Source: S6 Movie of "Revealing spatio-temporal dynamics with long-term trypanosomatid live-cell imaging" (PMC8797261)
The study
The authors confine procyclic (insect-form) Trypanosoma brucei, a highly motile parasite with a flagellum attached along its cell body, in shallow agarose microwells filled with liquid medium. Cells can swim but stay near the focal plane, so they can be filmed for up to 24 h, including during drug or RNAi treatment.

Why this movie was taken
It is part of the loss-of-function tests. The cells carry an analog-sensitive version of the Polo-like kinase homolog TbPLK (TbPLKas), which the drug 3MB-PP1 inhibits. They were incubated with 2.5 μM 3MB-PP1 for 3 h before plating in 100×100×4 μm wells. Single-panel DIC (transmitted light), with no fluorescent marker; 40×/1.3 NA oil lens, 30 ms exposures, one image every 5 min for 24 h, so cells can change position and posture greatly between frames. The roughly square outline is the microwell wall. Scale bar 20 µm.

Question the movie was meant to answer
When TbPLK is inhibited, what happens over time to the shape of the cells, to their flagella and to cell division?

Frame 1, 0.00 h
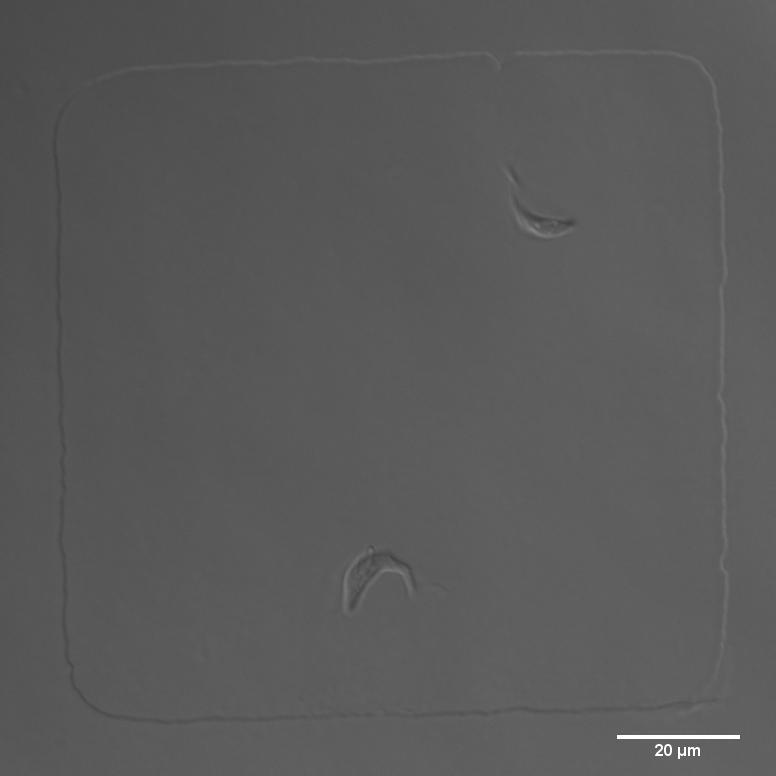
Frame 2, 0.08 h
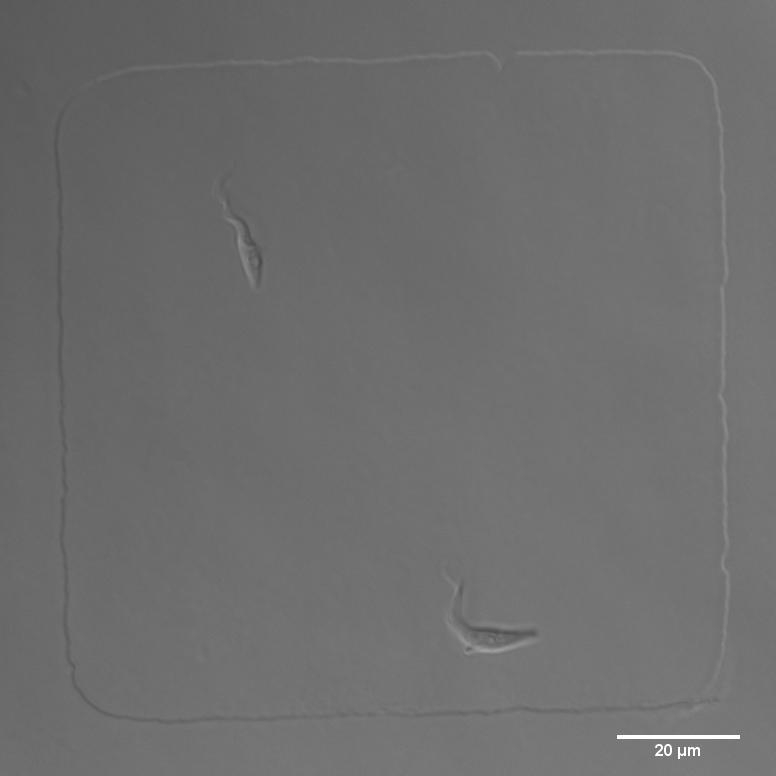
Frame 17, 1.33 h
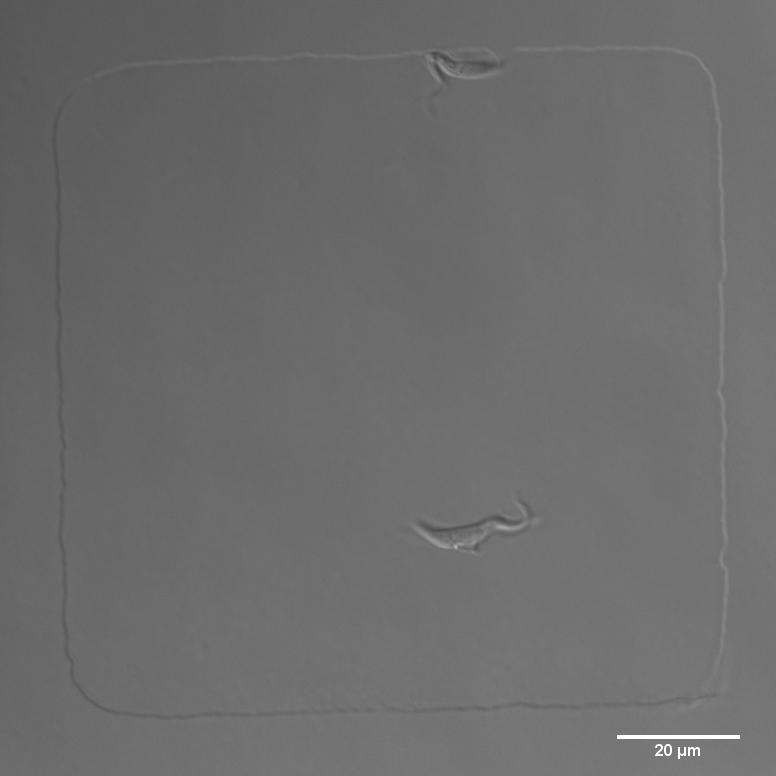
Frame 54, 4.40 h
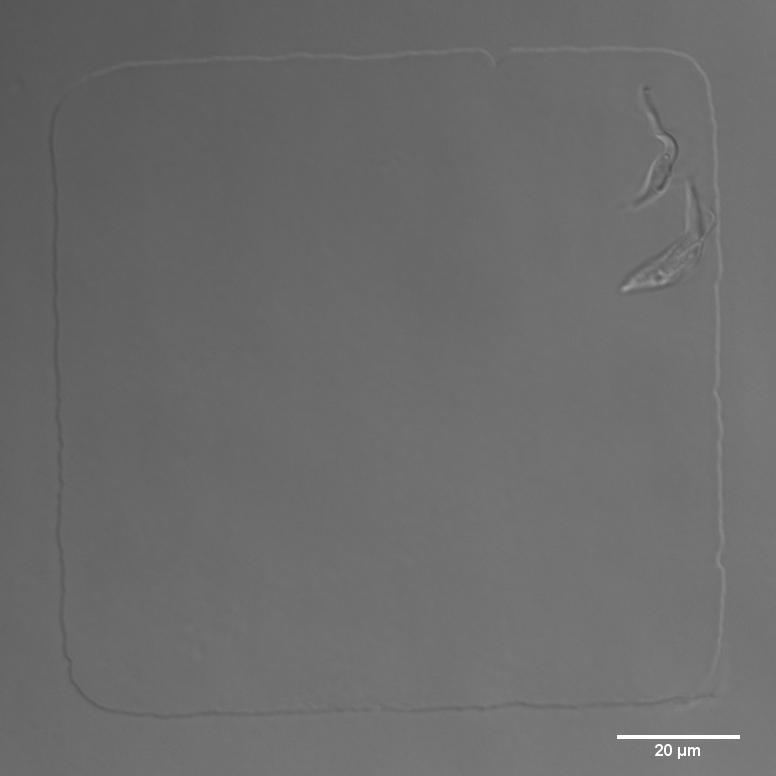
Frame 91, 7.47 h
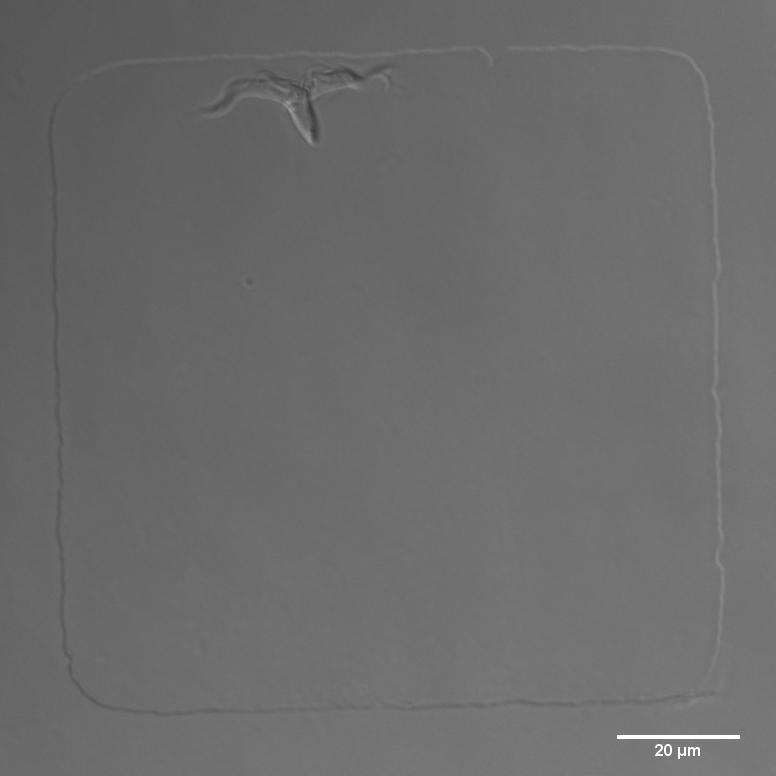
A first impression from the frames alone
Detachment starts as a closed loop: lateral attachment fails while the new flagellum's tip is still held. The frames show a loop with both ends on the body of the larger cell from 0.25 h. It lengthens and becomes a hairpin by 3.16 h, and is replaced by a strand with a free tip by 3.99 h. The slimmer cell raises its own loop by 2.16 h. Other work shows that a flagella connector joins the new flagellum tip to the old flagellum in procyclic cells. The inference is that TbPLK inhibition uncouples lateral (FAZ) attachment hours before tip attachment, so the two links are separable in time in one living cell. The background mentions no ordered, two-step release. Only two cells were seen, and DIC does not show the connector.

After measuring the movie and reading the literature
New flagellum detaches as a loop, then frees
When the kinase TbPLK was blocked, in both trypanosomes in this movie the new flagellum first bulged off the cell as a loop and later had a free end, which is what the source paper already reports from this same movie.

The observation is real, and it is the authors' own. In 2 of 2 cells in this movie a thin loop on the flank comes first and a free-ended strand later.

The larger cell is the strong case. It has a knob on its flank at 0 h, then a loop. Both ends plainly meet the body in 9 of the 33 frames between 0.25 and 2.91 h, and probably in 4 more; in the rest the view is blocked or shows one foot at most. The contour goes from 5.5 um to 15-19 um, with three falls on the way, while the ends stay 3.8-6.6 um apart. At 3.16 h it is a hairpin whose second end cannot be decided. A free end is visible by about 3.5 h and clear by 3.9-4.0 h. The slim cell is weaker: bulges or loops from about 2.1 h, a loop at 4.98 h and free strands at 5.40 h, but no visible loop in several frames between and a loop-like curve again at 5.56 h. Two frames of the larger cell, f31 and f33, look free-ended on their own, yet f32 and f36 again show two feet.

The cause is not tested here. Insect-form trypanosomes hold a new flagellum along its length by the attachment zone and at its tip by the flagella connector. If the new zone is not built, a growing flagellum held at both ends must bow out. The movie fits this, but DIC shows neither structure, and no untreated TbPLKas movie is offered. That the connector holds the tip, and that TbPLK inhibition causes the loop, come from the paper and earlier work. 'Never forms' is also a better description than 'fails'.

Other movies add little. S5, the only other TbPLKas movie, cannot be scored. Sampled uninhibited cells in S1, S2 and S7 showed no large persistent loop, with one small unexplained arc in S1 frame 110.

The paper states the result in its abstract, Results and Discussion. Fig 4D shows the larger cell's loop with arrows at the held tip from 25 to 155 min and full detachment at 235 min. Earlier fixed-cell work had already seen a new flagellum detached along its length but still connected at its tip. What remains is loop lengths in one cell, timing in a second, and a release window of 2.91 h to about 3.5-3.9 h. Correct, but already reported.

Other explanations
1. The forward foot is a free tip lying across the body. For: DIC cannot resolve the contact; f31 and f33 look free-ended. Against: two feet recur in 9 of 33 frames, including f32 and f36, which follow f31. About 8% for the larger cell.
2. The tip is held by a short residual FAZ or other adhesion. For: TbPLK knockdown is reported to give a shorter new FAZ (review). Against: the connector is the known tip link in insect-form cells and the authors say its assembly does not appear to need TbPLK. Not tested here; about 15%.
3. Release is normal connector disengagement, not rupture. The authors raise both and favour rupture. This movie cannot decide.
4. Confinement, light damage or compression artefact. Against: no large persistent loop in sampled uninhibited cells, and the loop moves with its cell. For: one small arc at S1 f110. About 2%.

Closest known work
PMC8797261 (source; passages, Discussion and Fig 4 opened): same movie, same observation, same interpretation. Left as new: only loop lengths, the second cell's times and a slightly earlier possible release.
PMC1857822 (passages opened): fixed PF16 RNAi cells have a 'detached but not de-connected new flagellum' with the connector at its distal end, and others detached and de-connected. Same separability of the two links; different gene, no live time order.
PMC7653357 (passages opened): review; TbPLK knockdown gives a short new FAZ and a detached new flagellum; no time order in the passages read.
PMC5241021 (passages opened): WDR1 depletion or TbPLK overexpression gives detached flagella; no time order in the passages read.
PMC4731218 (abstract only, not opened): connector structure.

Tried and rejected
Dating release at 3.16 h from the fading limb at f39: undecidable. A growth rate from loop contours: not monotonic. Scoring the order in S5: not possible at that resolution and interval. Searches did not return the original analog-sensitive TbPLK papers, so those were not read.

